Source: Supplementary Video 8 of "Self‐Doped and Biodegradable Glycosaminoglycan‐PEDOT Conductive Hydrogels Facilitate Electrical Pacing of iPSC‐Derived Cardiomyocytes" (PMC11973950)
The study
The authors make hydrogels from sugar polymers such as heparin, with or without side chains of the conductive polymer PEDOT, and test how heart muscle cells grown on them behave with and without electrical stimulation.

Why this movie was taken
It is the baseline recording, with no electrical stimulation, for the non-conductive control gel (HepK, heparin without PEDOT) in the vertical electrode device: one platinum wire in the gel, the other in the liquid above. Cardiomyocytes derived from human iPSCs (WTC-11 line) were seeded as a monolayer on the gel. They express the calcium reporter GCaMP (green, brighter when calcium rises). Single panel, widefield fluorescence, Tyrode buffer, 37 °C. The methods give 60 s recordings; this file's frame interval and scale are not stated.

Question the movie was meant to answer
Without stimulation, does the calcium signal change over time, and if so, how often and how uniformly across the field?

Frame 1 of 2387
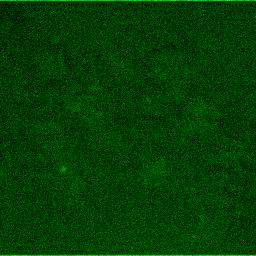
The cardiomyocytes, derived from human iPSCs, sit as a monolayer on a soft heparin gel that lacks PEDOT, so any rhythm here must come from the cells themselves. In such cells generally, an action potential opens L-type calcium channels, the entering calcium triggers more release from the sarcoplasmic reticulum through ryanodine receptors, and calcium on troponin drives contraction; SERCA and the sodium-calcium exchanger then clear it. GCaMP brightens when it binds that calcium. Because iPSC-derived cardiomyocytes are immature, with little of the inward-rectifier current that holds adult ventricular cells at rest, they often fire spontaneously, and gap junctions can carry each beat across a connected sheet. With no current passing between the platinum wires, this recording asks whether these cells pace themselves, how often, and whether they do so together.

At this moment the layer is probably between beats: GCaMP is dim throughout, only slightly above the noise in diffuse patches, with one small brighter spot that could be a cell with raised calcium, a cell holding more reporter, or a dying cell. Individual cell borders cannot be resolved, and one frame cannot separate diastolic rest from a layer that is silent or weakly expressing the reporter. A later synchronous rise would settle that.

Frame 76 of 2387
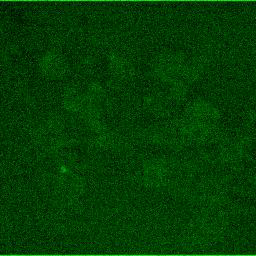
The cardiomyocytes pace themselves: with no stimulus, most of the responsive tissue goes through one calcium transient and returns almost to rest. GCaMP stays low at first, then one cluster at the edge of the field lights up alone. As it fades, many other clusters rise together, brighten further and fall, leaving a faint residue now that probably reflects the last calcium being cleared by SERCA and the exchanger. This shared rise points to electrical coupling, probably through gap junctions along the strands joining the clusters. The early cluster could be a separate pacemaker or lie upstream of the others; one beat cannot tell.

The dim first frame was therefore rest, not silence, and the responding cells form patchy clumps rather than an even monolayer. Dark gaps may be bare gel or cells without reporter. The small bright spot persists between beats, which favours high reporter content or a cell with sustained high calcium.

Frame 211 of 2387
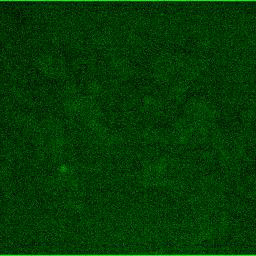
The main sheet of cardiomyocytes rests through this interval, while a cluster at the edge of the field, the one that fired alone before, has its own calcium transient. GCaMP in the central clusters fades from the last beat's faint residue to near baseline and stays there. The edge cluster brightens strongly and is dark again by now: its calcium rises and clears within about 30 frames, roughly 0.75 s. Frames are about 25 ms apart, since the same gel paced at 1 Hz in a companion recording of equal length beats every 40 frames.

Firing while the rest is quiet means the edge cluster does not depend on the visible clusters for its trigger: it may pace itself or be driven by cells out of view. Its two solo firings are about 148 frames apart, 3.7 s. Last time the others rose as it faded; so far they have not, though a delayed response is still possible. If none comes, weak coupling and independent pacemakers become likelier than slow conduction. The small bright spot holds steady throughout, so it is not taking part in the beat.

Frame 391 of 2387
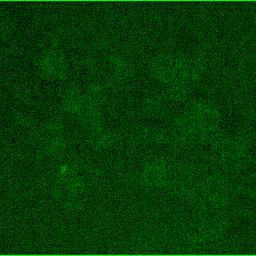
The main network of cardiomyocytes beats twice more without stimulation, so the self-pacing repeats. GCaMP rises together across the separate clusters soon after the last rest, about 36 frames (0.9 s) after the edge cluster's solo firing, and is mostly gone about 25 frames later. The next beat follows after 152 frames, 3.8 s, and the faint glow now is calcium being cleared from it.

The same clusters rising again across dim gaps supports a shared trigger, probably conduction through gap junctions.

The edge cluster behaves differently in the two beats. In the first it fires a second time, only about 40 frames after its solo transient and about 4 frames (0.1 s) after the network begins to rise. In the second it fires once, together with the network to within about 2 frames. A second firing so soon, and so close behind the network, suggests that the network re-excited a cluster already recovered from its first transient, which would mean some coupling from network to edge. An extra beat of its own, coinciding by chance, remains possible. The small bright spot again shows no clear transient.

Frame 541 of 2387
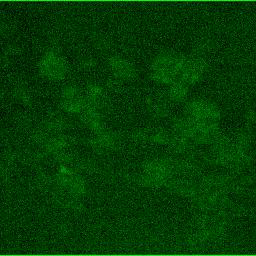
The main cardiomyocyte network clears one beat, rests and completes most of another. The partial glow last time was calcium being cleared: GCaMP is at baseline within about 15 frames, stays low, then rises strongly across the same clusters, and only the tail of the transient remains now. This beat comes 152 frames after the last, 3.8 s, the same interval as before, so the slow rhythm is regular.

The rise is almost simultaneous. The lower central cluster is slightly ahead and the upper clusters slightly behind, but the whole spread is about one frame, some 25 ms. That fits quick conduction through the connected clumps rather than a slow wave, and small differences in calcium kinetics could produce it too.

The edge cluster fires about 5 frames, 0.12 s, before the network and is dark now. Its nearest visible neighbour is among the last to rise, while the distant lower cluster is first, which argues against simple spread from the edge cluster across the visible network.

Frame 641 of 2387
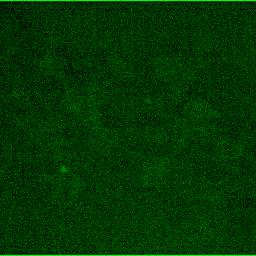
The cardiomyocyte network finishes its beat and then rests, with no new transient visible in any cluster. GCaMP drops from a fading glow to the resting level within 17 frames, about 0.4 s, and stays low for the next 80 or so, about 2 s. Calcium is probably being returned to the sarcoplasmic reticulum by SERCA and expelled by the exchanger. Each network transient lasts about 27 frames, or 0.7 s, so a similar beat could not have been missed here. The pause fits the slow rhythm of one beat every 3 to 4 s.

The upper clusters, which rose about a frame late, are as dim as the rest once the signal falls, and their decline lags by about as little. This argues against markedly slow calcium clearance there.

Faint cluster outlines persist without a clear further decline, so they probably show resting reporter fluorescence rather than calcium still being cleared. The edge cluster is also quiet, and the small bright spot stays steady.

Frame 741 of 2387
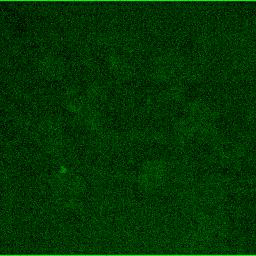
The cardiomyocyte network fires one complete spontaneous beat here, after the edge cluster has fired its own. The edge cluster raises calcium alone while the rest stays dim, and is dark again within about 20 frames of its peak. The network then lights up across essentially all its clusters and is back near baseline, the whole transient lasting about 27 frames, 0.7 s. It begins about 176 frames after the previous beat, 4.4 s, clearly longer than the 3.8 s of the last two, so the slow rhythm is not perfectly regular.

The edge cluster leads by about 28 frames, 0.7 s, compared with 0.1 s last time. Its own interval is the usual 152 frames: the network is the one that came late. This shifting lead favours a separate pacemaker over a fixed conduction delay. Unlike the beat where it fired twice, the edge cluster does not refire as the network peaks, perhaps because it is still refractory. The faint outlines return to their earlier level, consistent with resting reporter fluorescence.

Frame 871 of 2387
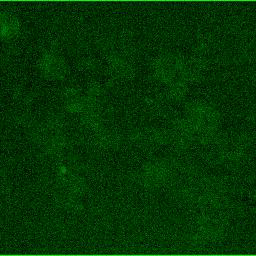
The edge cluster fires twice around a single beat of the cardiomyocyte network. It first fires alone while the network rests, and is dark again before the network begins to rise about 38 frames later, just under 1 s. The network then lights up across nearly all its clusters, and about 4 frames (0.1 s) after it starts the edge cluster brightens a second time, reaching its peak as the network is already falling. GCaMP is now almost gone from the network and still fading in the edge cluster.

The network beat comes 152 frames after the previous one, 3.8 s, and lasts about 27 frames, so its rhythm holds.

This repeats the earlier double firing, with the same gaps: the network follows the first firing by nearly 1 s, and the second firing follows the network by 0.1 s. When the lead was 0.7 s, no second firing came. The pattern fits a cluster that paces itself but can be re-excited by the network once it has recovered, with a refractory time somewhere between 0.7 and 0.95 s. That is an inference from timing; the connecting path is not visible.

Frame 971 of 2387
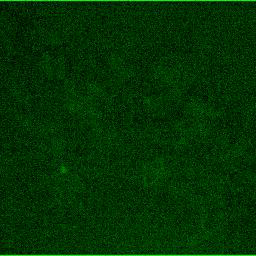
The cardiomyocyte network clears the last of its calcium and then rests, with no new beat by the end of the interval. GCaMP in the clusters falls to the faint resting level within about 17 frames and stays there for the next 80 or so, about 2 s. Transients of the duration seen earlier would be hard to miss over this stretch. The last beat peaked shortly before this interval, so the pause now lasts roughly 3 s, which still fits a 3 to 4 s rhythm; the next beat is due soon.

The edge cluster also drops to dark within about 17 frames and stays quiet. The late glow from its second firing was therefore calcium being cleared, not a lasting overload, and the extra beat starts no run of repeated firing. Both regions resting together does not itself show coupling, since two slow pacemakers would often overlap in their pauses.

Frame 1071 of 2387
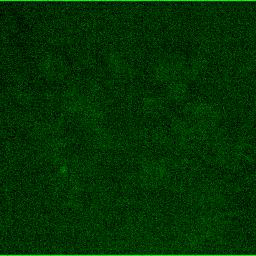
The cardiomyocyte network fires the expected spontaneous beat, then rests. GCaMP rises strongly across nearly all clusters and falls back within about 27 frames, 0.7 s. The beat comes about 148 frames after the last, 3.7 s, so the rhythm holds. The faint glow then settles to the resting level, probably as SERCA and the exchanger finish clearing calcium.

Thin strands bridging the left and right clusters also light up. Their cells take part in the beat, which makes them a plausible conduction route through gap junctions, though the near-simultaneous rise does not show which way it spread.

The edge cluster fires only once, with the network or about 2 frames behind it, and without a lead. This is its first firing since the extra one, about 147 frames earlier, which is its usual interval. The extra firing therefore seems to have reset its clock and brought it back into step. The same thing happened after the first double firing, so resetting by the network fits better than chance drift.

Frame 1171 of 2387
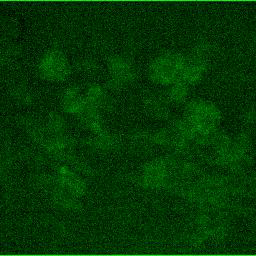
The cardiomyocyte network rests, then fires another spontaneous beat on schedule, led again by the edge cluster. GCaMP in the network stays at rest, becomes strong across nearly all clusters and bridging strands, and has largely faded within 14 frames of its peak. The remaining glow is the tail of calcium clearance. This beat comes about 155 frames after the last, 3.9 s, so the rhythm is holding steady.

The edge cluster is bright while the network is still dim, and is already fading when the network is strong. It leads by about 15 frames, just under 0.4 s. One beat ago the two fired together, so the lead has reopened: the edge cluster took about 137 frames to fire again and the network about 154.

That fits two pacemakers with slightly different periods, the edge cluster being the faster. The two earlier second firings, each just after a network beat, suggest the network can also reset it. A shared driver outside the field remains possible.

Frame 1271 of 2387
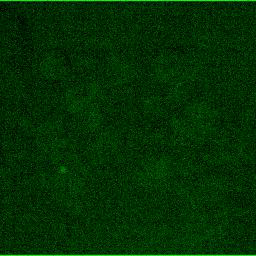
The cardiomyocyte network finishes clearing its calcium and then rests, with neither the network nor the edge cluster visibly firing. A weak GCaMP glow, about a sixth of the peak, still marks most clusters and strands at the start. All of them drop close to the resting level within 17 frames, about 0.4 s. No cluster visibly lags, so calcium removal seems similarly quick across the patches.

The quiet then lasts at least 83 frames, about 2 s. Counting from the last strong signal, nearly 3 s have passed without another beat, so a 3 to 4 s rhythm still holds. In iPSC-derived cardiomyocytes generally, funny current and spontaneous sarcoplasmic reticulum release can slowly depolarize the membrane between beats. Something similar probably sets this pause, but GCaMP shows no clear upward drift, and the noise could hide small local releases. The steady bright spot remains outside the cycle.

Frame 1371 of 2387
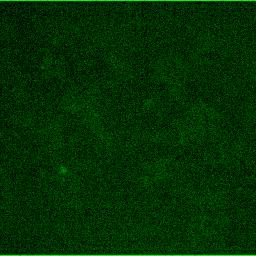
The cardiomyocyte network fires another spontaneous beat about 142 frames after the last, just under 3.6 s, and then rests. This is slightly earlier than usual for the network. GCaMP is strong across nearly all clusters and strands at the peak and near the resting level about 16 frames later; the whole transient lasts about 27 frames, 0.7 s.

The edge cluster again leads, but only by about 9 frames, 0.2 s, so its transient overlaps the network's: it is still half bright when the network peaks. In the faint onset many separated clusters are already slightly raised, but the distant lower central cluster is the clearest. This repeats the earlier order, though the clusters still follow one another within about a frame, and again argues against simple spread from the edge cluster through the visible tissue. The network does not make the edge cluster refire, as expected if the cluster is still refractory so soon after its own firing. A shared driver outside the field remains possible.

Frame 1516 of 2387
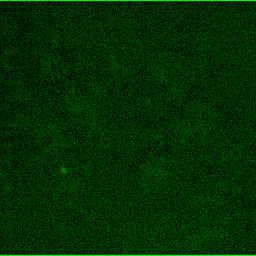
The cardiomyocyte network fires another spontaneous beat and recovers, keeping its slow rhythm. GCaMP is strong across almost all clusters and bridging strands at the peak and near baseline about 16 frames later, the whole transient taking some 27 frames, 0.7 s. This beat comes about 145 frames after the last, roughly 3.6 s, and the cells then rest for the remaining frames.

The isolated cluster at the edge fires about 5 frames, 0.12 s, before the network, so their transients largely overlap. There is no second firing. The short lead shows again that the delay between the two regions is not fixed.

During the beat, rounded clumps shine brighter than the thin strands joining them. Piled-up cells could explain that without larger calcium rises. The cells have probably drawn together because they hold each other more strongly than the gel, leaving narrow routes for conduction.

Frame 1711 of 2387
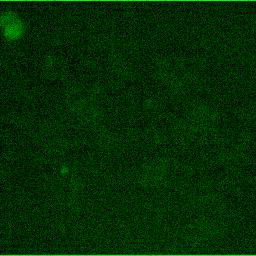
The edge cluster fires twice in this interval, each time while the cardiomyocyte network is at rest, with one network beat between. About 18 frames (0.45 s) after the first firing, the network lights up at full strength across nearly all its clusters, lasts about 27 frames and returns to rest. This beat comes about 150 frames after the last, 3.8 s, and its calcium rise is as large as earlier ones. The edge cluster does not refire with it.

The cluster's two firings are about 141 frames apart, 3.5 s, slightly shorter than the network's own period. A faster pacemaker would gain on the network beat by beat, and its lead has indeed grown from 0.1 s to nearly 0.5 s. That makes repeated leading expected even without a pathway from the edge cluster to the network, so the order alone does not show that it triggers the beat. At the end the edge cluster is rising again while the network is still dark, so another network beat should follow with a somewhat longer lead.

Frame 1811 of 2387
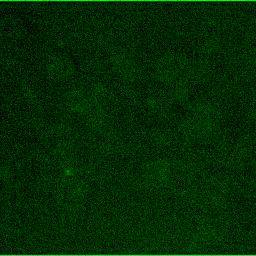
The cardiomyocyte network fires the beat that was due, and this time the tissue does not fully spring back. The edge cluster fires first and is almost dark when nearly all network clusters and strands become strong, about 24 frames, 0.6 s, later. The beat comes 148 frames after the last, 3.7 s, and lasts about 0.7 s; no further beat appears.

The network's contraction leaves the tissue displaced. The small bright spot moves by about 1.5% of the field's width toward the larger clusters opposite and stays there through the following rest. Other left-hand clusters shift similarly or more, right-hand ones less, so this is not a simple jump of the stage. Part of the sheet has probably slipped or let go of the gel, or the gel has yielded.

The edge cluster's lead has grown again, as expected if its pacemaker is slightly faster. That delay is long for direct gap-junction conduction over short distances. It does not refire as the network peaks, which could reflect refractoriness or absent coupling.

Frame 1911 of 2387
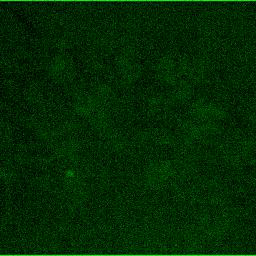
The cardiomyocyte network rests, then fires another spontaneous beat, again preceded by the edge cluster. That cluster is bright while the network is still dim and only faint once the network is strong, a lead of about 21 frames, just over 0.5 s. The beat comes about 141 frames after the last, 3.5 s. The edge cluster has now led several beats in a row, but by varying amounts, which fits a slightly faster pacemaker at least as well as a pathway into the network.

The lower central cluster dims a little before the upper clusters. The difference is only about a frame, so it could be later activation or slightly slower clearance there.

The small bright spot shifts by a further 1% of the field's width with this beat. It does not return as calcium is cleared but stays displaced through the following rest, and neighbouring clusters have moved the same way. So this is not slow mechanical relaxation: each of the last two contractions has left the tissue pulled further across, probably through slipping, partial detachment or yielding of the gel.

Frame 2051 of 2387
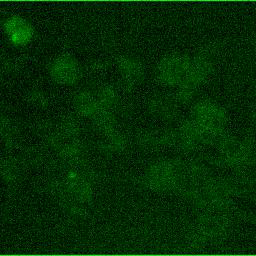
The edge cluster fires twice around a single network beat, as it has in two earlier beats. Its GCaMP is bright while the network still rests and has returned almost to baseline when the network begins to rise, about 36 frames, 0.9 s, after it. It then brightens again about 4 frames (0.1 s) behind the network and is still bright as the network clears its calcium. The two firings start about 40 frames apart, 1 s, far shorter than its usual 3.5 s. The network's own beat comes 150 frames after the last, on schedule.

The fall and fresh rise rule out one prolonged transient. In all three cases the second firing trails the network by the same short time and occurs only when the first was 0.9 s or more ahead; leads of up to 0.7 s brought none. The network therefore probably re-excites the edge cluster once it has recovered from refractoriness. An afterdepolarization within the cluster would not be expected to keep time with the network.

The tissue is pulled slightly further across again with this beat.

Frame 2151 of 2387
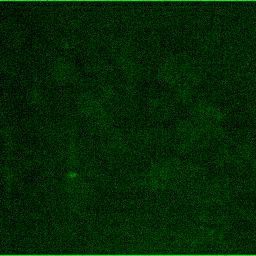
The cardiomyocyte network and the edge cluster both clear their calcium and then rest, with no further firing visible. The edge cluster's second transient is gone within 17 frames, about 0.4 s. Its extra firing was therefore brief and started no visible run of repeated beats, which makes sustained calcium overload there unlikely. Network GCaMP settles to its faint resting level over the same time. It has now been about 118 frames, 3 s, since the network peaked, so its next beat is nearly due.

The edge cluster has not refired about 154 frames after its first transient, whereas its recent firings came 136 to 148 frames apart. It is overdue counted from the first firing, but not from the extra one, only about 106 frames ago. The extra firing has probably reset its pacemaker. In other work a single stimulus to spontaneously beating clusters of human stem-cell cardiomyocytes shifts the timing of later beats (PMC12900431). If the network now fires without any lead from the edge cluster, that cluster cannot be its required trigger.

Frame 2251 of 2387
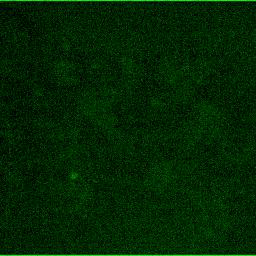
The cardiomyocyte network and the edge cluster fire together this time. GCaMP is at rest in both regions before the beat, strong across nearly all clusters, strands and the edge cluster at its peak, and only faint about 16 frames later. The network beat comes 148 frames after its last, 3.7 s, its usual interval, and again lasts about 0.7 s.

The edge cluster rises with the network or up to 2 frames after it, with no lead at all. It fires about 143 frames after its extra transient, close to its usual interval, but over 180 after its first one. This supports the idea that the extra firing reset its pacemaker, although the network could equally have triggered it now. Because the network fires on time without any lead from it, the edge cluster is not its required trigger. Each of the three double firings has been followed by such a joint beat. No second firing follows in the remaining frames, so the double response is not a fixed part of the cycle.

The tissue again stays slightly further displaced afterward.

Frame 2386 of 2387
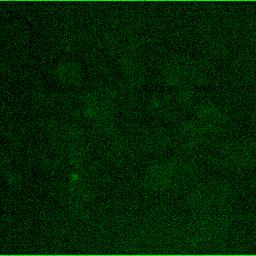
The cardiomyocyte network ends the recording with one more spontaneous beat, again preceded by the edge cluster. GCaMP in that cluster is bright while the network rests; about 17 frames later, 0.4 s, the network rises in its clusters and strands, and the edge cluster is nearly dark as it peaks. The network is near baseline about 16 frames after its peak, so its calcium is again cleared quickly, and neither region visibly refires.

The network's interval is about 159 frames, 4 s, slightly long. The edge cluster fires about 141 frames after their shared beat, its usual interval, so its lead returns because it recovers sooner. That fits a faster pacemaker that runs ahead of the network until a network beat catches it recovered and resets it, though a shared driver outside the field remains possible.

Overall, unstimulated cells on this non-conductive gel beat about 16 times a minute, together in the network to within about a frame, but not across the whole field.

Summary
Human iPSC-derived cardiomyocytes on this non-conductive gel pace themselves. In each beat most clusters and the strands between them raise calcium, reported by GCaMP, and clear it within about 0.7 s. Known pathways are L-type entry with ryanodine-receptor release, then SERCA and exchanger removal; the movie does not separate them.

The network beats 16 times, from about frame 57 to 2341 (1.4 to 58.5 s). Beats are 141 to 176 frames apart, averaging 152 (3.8 s). The same gel paced at 1 Hz, in a companion recording of equal length, beats every 40 frames, so each frame is about 25 ms and the rate is close to 16 beats per minute.

An edge cluster fires 19 times. It precedes 13 of the 16 network beats, by 0.1 to 0.95 s, and joins the other three without a lead. In three beats (near frames 221, 853 and 2033) it fires a second time, about 0.1 s after the network. From about frame 1600 the tissue is pulled across the field in small steps, one per beat.

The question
Yes: without stimulation the calcium signal rises and falls repeatedly, about 16 times per minute. The rhythm is fairly steady, with one longer interval of 4.4 s and no missed beat. Beat size in the network stays constant while the whole background dims steadily, so that dimming does not report falling calcium.

Within the network the signal is nearly uniform in time: clusters rise within about one frame, 25 ms, of each other. Rest (frames 1, 641) alternates with activity across most clusters (frame 1157). The whole field is not uniform, because the edge cluster usually fires at another moment, and dark gaps may lack cells or reporter. One recording cannot show what the gel contributes.

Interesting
1. The edge cluster behaves like a slightly faster pacemaker (about 3.6 s against 3.8 s) that the network can reset. It refires only when its first transient is 0.9 s or more ahead, not at leads of 0.7 s or less, and the next beat is then shared. This suggests coupling from network to edge once the cluster is no longer refractory; in other work, single stimuli shift the beat timing of human stem-cell cardiomyocyte clusters (PMC12900431). I am confident of the timing and moderately confident of the cause, since three cases are few and a driver outside the field is possible. Activation mapping over a wider field, cutting the connection or a gap-junction blocker would test it.

2. The left clusters and the steady bright spot move inward with successive beats and do not return between them; right-hand clusters move the same way but about half as far or less. The uneven, beat-linked steps suggest contraction slipping or partly detaching the sheet, or deforming the gel, rather than stage drift. My confidence is moderate. More of the edge tissue enters the field as a result, so its late brightness is not a calcium change. Beads in the gel and a myosin inhibitor would test it.

3. The lower central cluster rises slightly before the upper ones in most beats, by about a frame. This could be fast conduction from that side or different calcium kinetics. My confidence is low. Faster voltage and calcium imaging together would separate these.

